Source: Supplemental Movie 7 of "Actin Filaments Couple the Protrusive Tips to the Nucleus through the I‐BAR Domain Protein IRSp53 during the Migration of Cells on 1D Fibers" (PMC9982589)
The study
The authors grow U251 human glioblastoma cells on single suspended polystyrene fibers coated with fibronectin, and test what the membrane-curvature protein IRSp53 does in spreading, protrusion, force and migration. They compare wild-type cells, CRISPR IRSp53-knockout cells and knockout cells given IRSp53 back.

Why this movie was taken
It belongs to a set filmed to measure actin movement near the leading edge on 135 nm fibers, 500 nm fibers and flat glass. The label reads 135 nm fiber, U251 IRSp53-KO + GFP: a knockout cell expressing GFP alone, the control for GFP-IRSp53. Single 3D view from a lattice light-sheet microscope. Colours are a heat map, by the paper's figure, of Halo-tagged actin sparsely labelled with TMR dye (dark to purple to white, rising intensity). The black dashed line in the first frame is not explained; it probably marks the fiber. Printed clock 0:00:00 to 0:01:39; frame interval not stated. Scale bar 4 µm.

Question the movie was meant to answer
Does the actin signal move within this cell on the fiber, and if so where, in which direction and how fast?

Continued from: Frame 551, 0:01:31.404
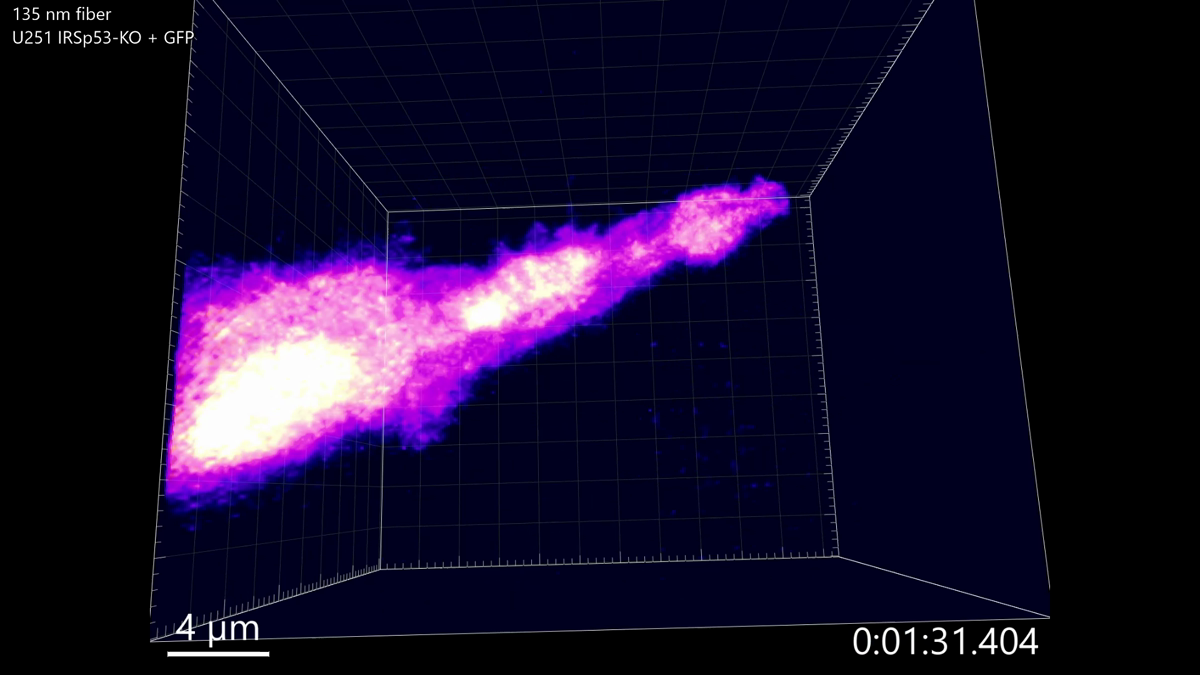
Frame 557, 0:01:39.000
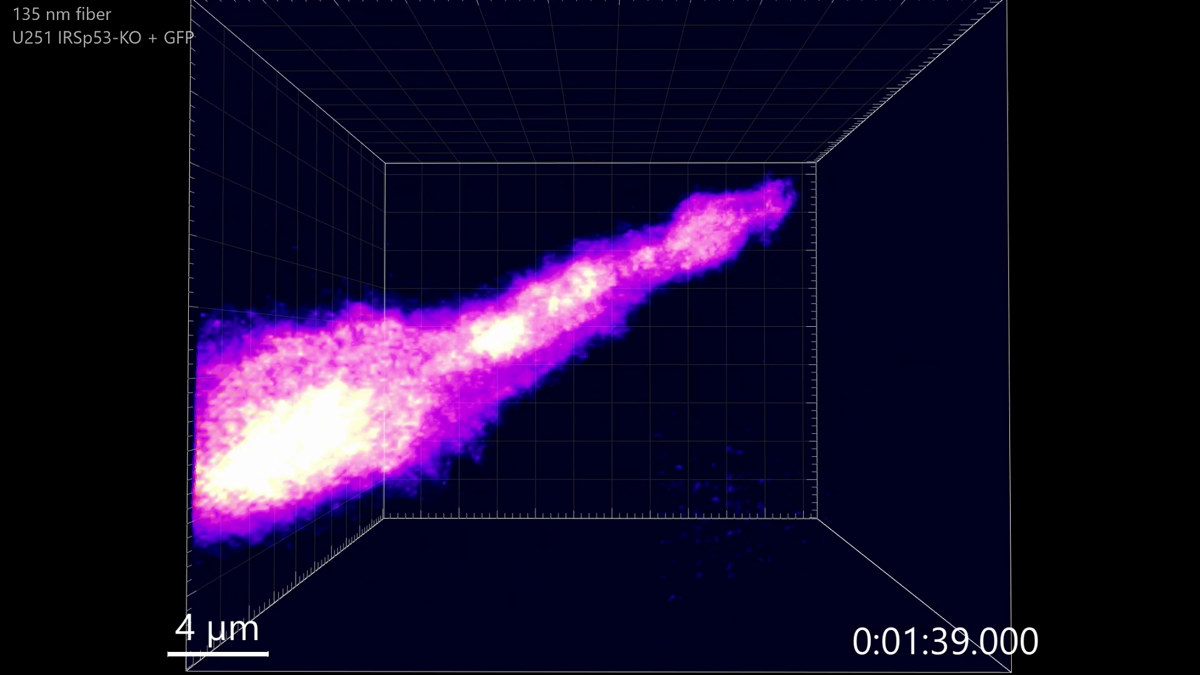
The knockout cell's actin accumulations end the recording holding their stations along the fiber. Over the last 7.6 s the spacings from distal swelling to the compact axial spot, and from spot to basal mass, change by less than about 0.3 µm, so any net sliding relative to one another stays below roughly 40 nm/s, although the viewpoint jumps. Typical slow retrograde flow could still run through them unseen. The spot looks slightly larger and more distinct from the dimmer stretch ahead, consistent with local turnover continuing.

The broad flap where the body narrows now appears as a sloping edge with short, ragged projections, supporting an existing edge of the flattened body over a new lamellipodium-like protrusion, though partial withdrawal is possible. Projections above the axial band are less distinct and the tip sits at most about 0.4 µm farther from the swelling; both could reflect the angle.

Across the movie, actin redistributes between fixed sites without IRSp53. The only directional motion found is the slow inward drift of texture, roughly 25 nm/s, in the rear of the distal swelling, and it is seen from one angle only.

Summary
A U251 cell lacking IRSp53 grips a thin fiber, where actin assembly, myosin II pull and adhesion together normally set protrusion and flow. Its actin forms a basal mass, axial patches and a distal swelling. By clock time, the swelling dims from about 7 to 25 s as an axial patch brightens behind it. A fine tip process extends about 1.6 µm by 17–21 s, then the front withdraws roughly 2.3 µm by 35–39 s. From 26 to 47 s two axial patches become one band. By 51 s the rear of the band is brightest, and by 64 s it has lost about 2 µm from its front while its rear edge stays put. The front advances again until about 68–71 s, then falls back. From about 83 s the band dims, leaving a compact rear spot. Side spikes come and go throughout. The first and last frames, seen from nearly the same angle, show the main accumulations within about 0.5–1 µm of their original stations, a dimmer swelling and a tip up to about 0.6 µm closer to it.

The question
Partly. Most of the change is redistribution, not travel: between 26 and 64 s the brightest axial actin moves toward the body because a rear patch brightens and a front patch fades, with edges and spacings nearly fixed. Texture in the axial patches shows no net drift beyond about 15 nm/s from 6 to 97 s. In the rear of the distal swelling, however, texture drifts toward the body at roughly 25 nm/s (about 15–40). That lies within lamellar retrograde flow in other cells, 0.05–2.5 µm/min (PMC2535565). I am moderately confident: it is clear in the one nearly steady view but not confirmed while the view turns, no direction could be measured nearer the tip, and single speckles cannot be followed at these intervals. This cell alone cannot show IRSp53's effect; a companion movie of one knockout cell given GFP-IRSp53 shows a fan-like front and more, longer side spikes.

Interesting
1. Actin grows and fades at nearly fixed stations separated by a neck. These could be adhesion sites or cytoplasmic bulges squeezed by the cortex. I am fairly sure of the pattern, unsure of the cause. Imaging paxillin, a membrane marker and a volume dye with actin, then inhibiting myosin II, would separate these.

2. Side spikes appear without IRSp53. One at the neck reaches about 2 µm by 76 s and is nearly gone by 83–84 s, seen from two angles. Other proteins might build it: in melanoma cells FMNL2-driven filopodia need the I-BAR protein IRTKS but not IRSp53 (PMC9579038). Leading-edge ruffles can also coil around suspended fibers (PMC10497540), so some spikes may swing as well as grow. I am confident that it is real, not about its mechanism. Spike lifetimes in wild-type and rescued cells, and formin or Arp2/3 inhibition, would test this.

3. The tip extends at roughly 100–200 nm/s, then withdraws near 150 nm/s and stops, suggesting weakly held protrusion. The movement is clear in the steady view; weak adhesion is a guess. Fixed-view imaging with adhesion markers and fiber-force measurements could test it.

